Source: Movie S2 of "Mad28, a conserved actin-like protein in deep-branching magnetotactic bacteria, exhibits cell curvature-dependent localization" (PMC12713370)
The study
Magnetotactic bacteria make magnetosomes, organelles each holding a magnetic crystal. Some carry two magnetosome-associated actin-like proteins, MamK and Mad28. The authors study where Mad28 from Solidesulfovibrio magneticus RS-1 localizes and whether its role overlaps with that of MamK.

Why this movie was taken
It is part of a rescue test in living cells of another species, Magnetospirillum magneticum AMB-1. The cells lack their own mamK gene (ΔmamK) and express, from one plasmid, RS-1 Mad28 and MamC-GFP. Green is MamC-GFP, which marks magnetosomes; Mad28 itself is not labelled. Imaging was by HILO fluorescence microscopy (inclined laser illumination), one image per minute. The printed clock runs from 00:00 to 14:00 (min:s), 15 frames. The fields labelled i), ii) and iii) appear to be separate example cells of the same strain; the caption does not explain them. Cell outlines are not shown. The scale bar is probably 1 µm, as in the related figure, but its length is not stated for the movie.

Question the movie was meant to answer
How do the magnetosomes in ΔmamK AMB-1 cells expressing RS-1 Mad28 behave over 14 min, and do they keep or change their positions?

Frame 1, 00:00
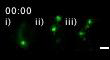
Each of these *Magnetospirillum* cells carries magnetosomes, inner-membrane-derived compartments that hold a magnetic crystal, and MamC-GFP sits on their membranes. In wild-type AMB-1, other work shows that filaments of the actin-like protein MamK hold magnetosomes nearly still along the cell, and that this needs MamK's ATPase activity; without MamK, most cells contain scattered magnetosomes that wander over minutes (PMC5550748). Here RS-1 Mad28 is the only MamK substitute supplied, so the test is whether a foreign actin-like protein can anchor the organelles. AMB-1 also has a second, MamK-like actin that is still made in ΔmamK cells (PMC2818848), so the background may not be free of filaments. Steady foci would fit anchoring; wandering foci would suggest that Mad28 cannot anchor, or does not engage AMB-1's magnetosomes.

At the start, the magnetosomes are grouped unevenly rather than in one continuous line. Cell i has a single strong MamC focus toward one end of a faint, curved haze, probably dispersed MamC-GFP or small, out-of-focus magnetosomes. Cells ii and iii each have two main foci, with weaker signal between or beyond them. Each focus could contain several magnetosomes, since they are smaller than the resolution limit. Gaps alone do not show failed anchoring, because wild-type AMB-1 chains are also fragmented (PMC9512821) and one time point says nothing about movement.

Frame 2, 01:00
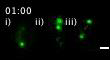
The magnetosome groups are not all holding fixed spacing, which hints that Mad28 is not clamping them firmly in place. In cell ii the two main MamC foci close to roughly half their earlier separation and the line between them turns, with signal now bridging the gap. In cell iii one group stays nearly still while the other moves away by about 0.3 µm, if the bar is 1 µm. Cell i's single focus shifts only slightly. By comparison, in a companion movie of cells given RS-1 MamK, the groups within a cell keep their spacing to within a few hundredths of a micrometre from minute to minute.

Because spacing changes within cells, sideways drift of a whole cell cannot explain it. Loosely held magnetosomes would probably wander by thermal motion through the crowded cytoplasm, and their crystals may attract one another when close. Rolling or tilting of a curved cell would also change the projected spacing, and with no outlines here that remains possible for cell ii, where the axis turns too. One interval cannot separate sustained wandering from a brief reorientation of the cell.

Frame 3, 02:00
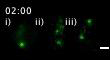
The magnetosomes of cell ii are redistributed again, while those of cells i and iii nearly hold their places. In cell ii the bright pair of MamC groups near one end gives way to a dimmer, wider arrangement: one focus lies nearer mid-cell and another toward the opposite end, about 1.2 µm apart if the bar is 1 µm, with faint signal left where the pair was.

Free organelles could have dispersed along the cell. However, weak signal already lay near the newly bright end, and the original foci faded, so a rolling or tilting cell may instead have brought different groups into focus. The foci therefore cannot be matched with confidence between minutes, and the earlier "closing" of this pair may not have been one pair approaching.

Cell iii's groups shift by only about 0.1 µm, so its earlier separation did not continue at that pace. Cell i's stable focus fits anchoring, but also a large cluster confined near one end.

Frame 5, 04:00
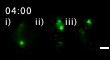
Mad28 is not visibly holding the magnetosomes of cell ii in one fixed arrangement, although how far each organelle travels remains unclear. At 03:00 the two brightest MamC groups lie close together toward one end, with weak signal at the other. By 04:00 that balance reverses: a bright, bridged pair occupies the opposite end, leaving only a trace behind. Direct transfer would require about 1.7 µm in a minute, if the bar is 1 µm. In AMB-1 without MamK, magnetosomes move less than 1 µm per minute (PMC5550748), so this is probably not one pair crossing the cell. More likely different groups gathered or came into the thin focal plane, by moving through the depth of the cell or because the cell itself turned.

In cell iii, one group stays put while its partner spreads, dims and shifts about 0.5 µm toward it, a step within the range of free magnetosomes. A group partly leaving focus would also dim. Cell i's main cluster again stays within about 0.2 µm, so positional stability differs between cells. Anchoring could explain that, but so could confinement near one end or the slow diffusion of a large cluster.

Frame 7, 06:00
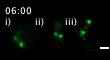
The magnetosomes of all three cells now change arrangement, so cell i is no longer a clear example of stability, although its main cluster remains confined near one end. That cluster shifts only about 0.2 µm (if the bar is 1 µm), while the faint curved haze shortens and a second distinct MamC focus condenses about 1 µm away. The cell's total signal changes little as this happens, so material already in the haze probably gathered there, though a group coming into focus could look similar.

In cell ii, the pair near one end merges into one bright mass by 05:00, then a pair lies about 1 µm nearer mid-cell, its axis turned and faint signal left behind. In cell iii, the partner group moves about 0.5 µm away from the steady one and returns, brightening again, so its earlier dimming was not permanent loss.

This back-and-forth looks like loose, confined wandering rather than directed transport. In AMB-1 lacking MamK, small foci move fast and large bright ones move slowly (PMC5550748), so cell i's strong cluster may be steady because it is large. Mad28 is not visibly enforcing a fixed chain, but partial tethering of the steady groups remains possible.

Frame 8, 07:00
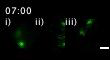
Cell ii's magnetosomes again fail to keep a fixed pattern. The close pair of MamC foci is replaced by two weaker ones about 2.3 µm apart (if the bar is 1 µm), and both are cut off at the edge of the cropped field. Loose groups could have separated, but both foci also lie to the same side of where the cell's signal had been, so the cell may have shifted or turned partly out of view, exposing other groups. In a companion lower-magnification movie of the same strain, cell outlines hold still over a similar time, so such a shift would be unusual, but it cannot be excluded for this cell.

Cell i's main cluster stays in place while its partner blurs, dims and lies about 0.6 µm farther along, so the second focus was not a lasting cluster in focus. Its material probably spread back into the haze. Cell iii's groups dim but hold position within about 0.2 µm. That fits tethering in Mad28-expressing cells, but a single quiet minute would also occur with confined, loosely held groups.

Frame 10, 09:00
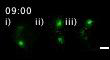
The Mad28-expressing cells again combine one steady magnetosome group with partners that do not keep their form, so any tethering appears uneven within a cell. In cell iii, the steady MamC focus stays within about 0.1 µm (if the bar is 1 µm), while its partner tightens and brightens at 08:00, then breaks into dim patches by 09:00. The steady group grows brighter in that same minute, so loss of focus across the whole cell does not explain the partner's fading. Real dispersal of loosely held magnetosomes, or their movement through the depth of the cell, fits better.

In cell ii, the signal weakens to a diffuse patch near one end plus a faint spot, then returns as two distinct foci about 1.8 µm apart. Compared with 07:00, both lie about 0.4–0.5 µm away from the cropped side, as a whole-cell shift would give, but the 08:00 pattern does not link them in a simple path, and the spacing changes as well. Movement of the cell and of its magnetosomes could both contribute.

Cell i's main cluster barely shifts, while its partner fades and weak signal now lies about 1.7 µm away. Confinement or large size could still mimic anchoring.

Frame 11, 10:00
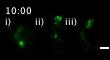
The two magnetosome groups of cell ii move in different directions, so a simple shift of the whole cell does not explain this minute. One MamC group moves about 0.5–0.6 µm lengthwise, toward its end of the cell (if the bar is 1 µm). The other also moves lengthwise but slips about 0.5 µm sideways, so their spacing grows from about 1.8 to 2.0 µm and the line between them tilts. The first group becomes irregular and may be partly cut off by the cropped field, while the other shrinks and dims. Loosely held groups wandering independently would do this; rotation of the cell combined with drift could also contribute.

Cell i's main cluster moves less than 0.1 µm, and the faint curved haze strengthens beside it, resembling its form at the start. Magnetosomes or MamC-GFP there have therefore not been lost, and probably redistribute within the cell or through its depth.

Cell iii's steady group lengthens but shifts only about 0.1–0.2 µm, while its partner fades further. Mad28 could be tethering these persistent groups, but passive confinement, or slow movement of a large cluster, would look the same.

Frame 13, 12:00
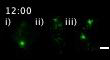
Cell iii's magnetosome partner group re-forms as a compact, bright MamC focus at 12:00, after staying a faint patch at 11:00, so its magnetosomes were not permanently scattered. The recovery also argues against bleaching as the main cause of its fading. It lies about 1.8 µm (if the bar is 1 µm) from the steady group, which itself spreads and dims at 11:00, then tightens and brightens again within about 0.15 µm of its place. Because both groups recover together, a brief loss of focus probably explains part of the change. The partner's much larger swing suggests that its magnetosomes also regrouped, perhaps helped by attraction between crystals.

Cell i's main cluster stays within about 0.1 µm while the curved haze dims and straightens. The bright cluster is thus far more stable than the signal beside it, as expected if magnetosomes there are tethered by Mad28, confined at that end, or simply packed into a large, slow cluster.

Cell ii's foci fade into diffuse patches. Dispersal is possible, but this cell dimmed and recovered at 08:00–09:00, so defocus remains plausible.

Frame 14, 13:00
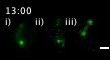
Cell iii's magnetosome groups draw closer together, so Mad28 is not holding them at a fixed spacing. One MamC focus stays within about 0.1 µm (if the bar is 1 µm) while the other moves about 0.4 µm toward it, cutting their separation from about 1.8 to 1.5 µm. In the companion cells given RS-1 MamK, spacing never varies this much. A weak signal now bridges the gap, probably magnetosomes between the groups that have come into focus or moved there. Loose groups could approach like this; a tilt would also shorten the projected distance, but a tilt is not seen independently.

In cell ii, a bright, uneven group reappears where only faint patches lay, while the opposite end dims to scattered spots. The group was therefore not permanently dispersed. Exchange of brightness between ends in one minute probably does not mean that organelles cross the whole cell; groups at each end may gather and scatter, or move in and out of focus, and turning of the cell remains possible.

Cell i's main cluster again shifts less than 0.1 µm as the curved haze partly returns, so tethering, confinement and large cluster size remain unresolved.

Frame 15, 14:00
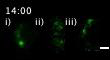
The magnetosomes end the movie without settling into one fixed arrangement. In cell ii, the strong MamC group gives way to dim patches spread over about 2 µm (if the bar is 1 µm), and the opposite end brightens again. The cell's total signal does not fall in this minute, so the change is a redistribution along the cell rather than simple defocus; loose organelles scattering would do this, although video compression makes the individual patches unreliable.

Cell iii's partner group dims, narrows and moves about 0.3 µm closer to the steady group, leaving faint signal behind; the steady group becomes irregular but shifts only about 0.1 µm. Cell i's main cluster again moves less than 0.1 µm, while the curved haze beside it strengthens, so that material was not lost.

Over 14 min, then, one group stays put in cells i and iii while other signal keeps changing. Cell iii's two groups ranged between about 1.3 and 2.0 µm apart, whereas groups in companion cells given RS-1 MamK keep their spacing almost exactly. Mad28 does not visibly maintain a stable chain as RS-1 MamK does. It may still tether some magnetosomes, but ΔmamK cells with no substitute are not shown, and there large clusters also move slowly (PMC5550748), so weak rescue cannot be told from none.

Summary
In AMB-1, other work shows that MamK filaments hold magnetosomes in a nearly still chain; without MamK, most cells contain scattered, moving magnetosomes (PMC5550748). Here RS-1 Mad28 is tested in MamK's place, with MamC-GFP reporting magnetosomes but not Mad28.

At 00:00 the magnetosomes sit in separate groups. Cell i's main cluster then stays near one end throughout, shifting about 0.2 µm or less per minute (if the bar is 1 µm), while the curved haze and a transient second focus (06:00–07:00) change beside it. Cell ii's pattern rearranges repeatedly: bright signal swaps ends at 03:00–04:00, weak foci lie far apart at 07:00, two groups move in different directions at 09:00–10:00, and dim patches spread along the cell at 14:00. In cell iii one group holds its place while its partner spreads (04:00), returns (06:00), fades (09:00–11:00), re-forms (12:00) and moves closer (13:00–14:00). That partner moves about 0.3 µm per minute on average but does not travel steadily away, as expected of confined wandering. Recovery after dimming shows that these groups were not permanently lost.

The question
Some magnetosome groups keep their positions, but the overall arrangement does not. Cell i's main cluster and one group in cell iii stay nearly fixed (compare 00:00, 07:00 and 14:00), while cell iii's partner (04:00, 12:00, 14:00) and cell ii's pattern (00:00, 04:00, 07:00, 14:00) change. Cell iii's two groups range from about 1.3 to 2.0 µm apart. In the companion movie of ΔmamK cells given RS-1 MamK, spacing between groups stays constant to within a few hundredths of a micrometre over the same 14 min. RS-1 Mad28 therefore does not give MamK-like anchoring in these cells.

Rolling of the cells is not the leading explanation: outlines in the low-magnification movie of the same strain hold still apart from a drift shared by the whole field. It cannot be excluded for cell ii, whose foci cannot be tracked at one-minute intervals and partly leave focus or the cropped view. Three cells are few, and ΔmamK cells with no substitute are not shown, so partial rescue cannot be separated from none. In the relative *M. gryphiswaldense*, Mad28 proteins from other bacteria only partly replaced MamK (PMC10653835).

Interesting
1. Within cells iii and i, one group stays put while other signal changes. The low-magnification Mad28 movie shows the same contrast: large bright clusters persist while dim spots in the cell body shift. Mad28 could tether the steady groups, as could AMB-1's own MamK-like actin (PMC2818848), but in ΔmamK cells brighter foci also diffuse more slowly (PMC5550748), so size alone may suffice. Confidence is high for the pattern, low for the cause. Test: compare mobility at matched brightness in cells with empty vector, Mad28 and ATPase-mutant Mad28, with Mad28 labelled.

2. Partner groups separate and come together again (cell iii, 06:00 and 12:00–14:00). Magnetic attraction between crystals could gather loose organelles, but chance encounters or changing focus could mimic it. Confidence is low. Test: fast three-dimensional tracking in firmly immobilized cells with and without iron, which removes crystals.

3. Cell i's haze follows a curve and repeatedly fades and returns, while the cell's total signal changes little. It may mark small mobile magnetosomes along the curved membrane, or dispersed MamC-GFP. Confidence is low. Test: correlate fluorescence with electron cryotomography, and remove the curvature-associated protein McaA.

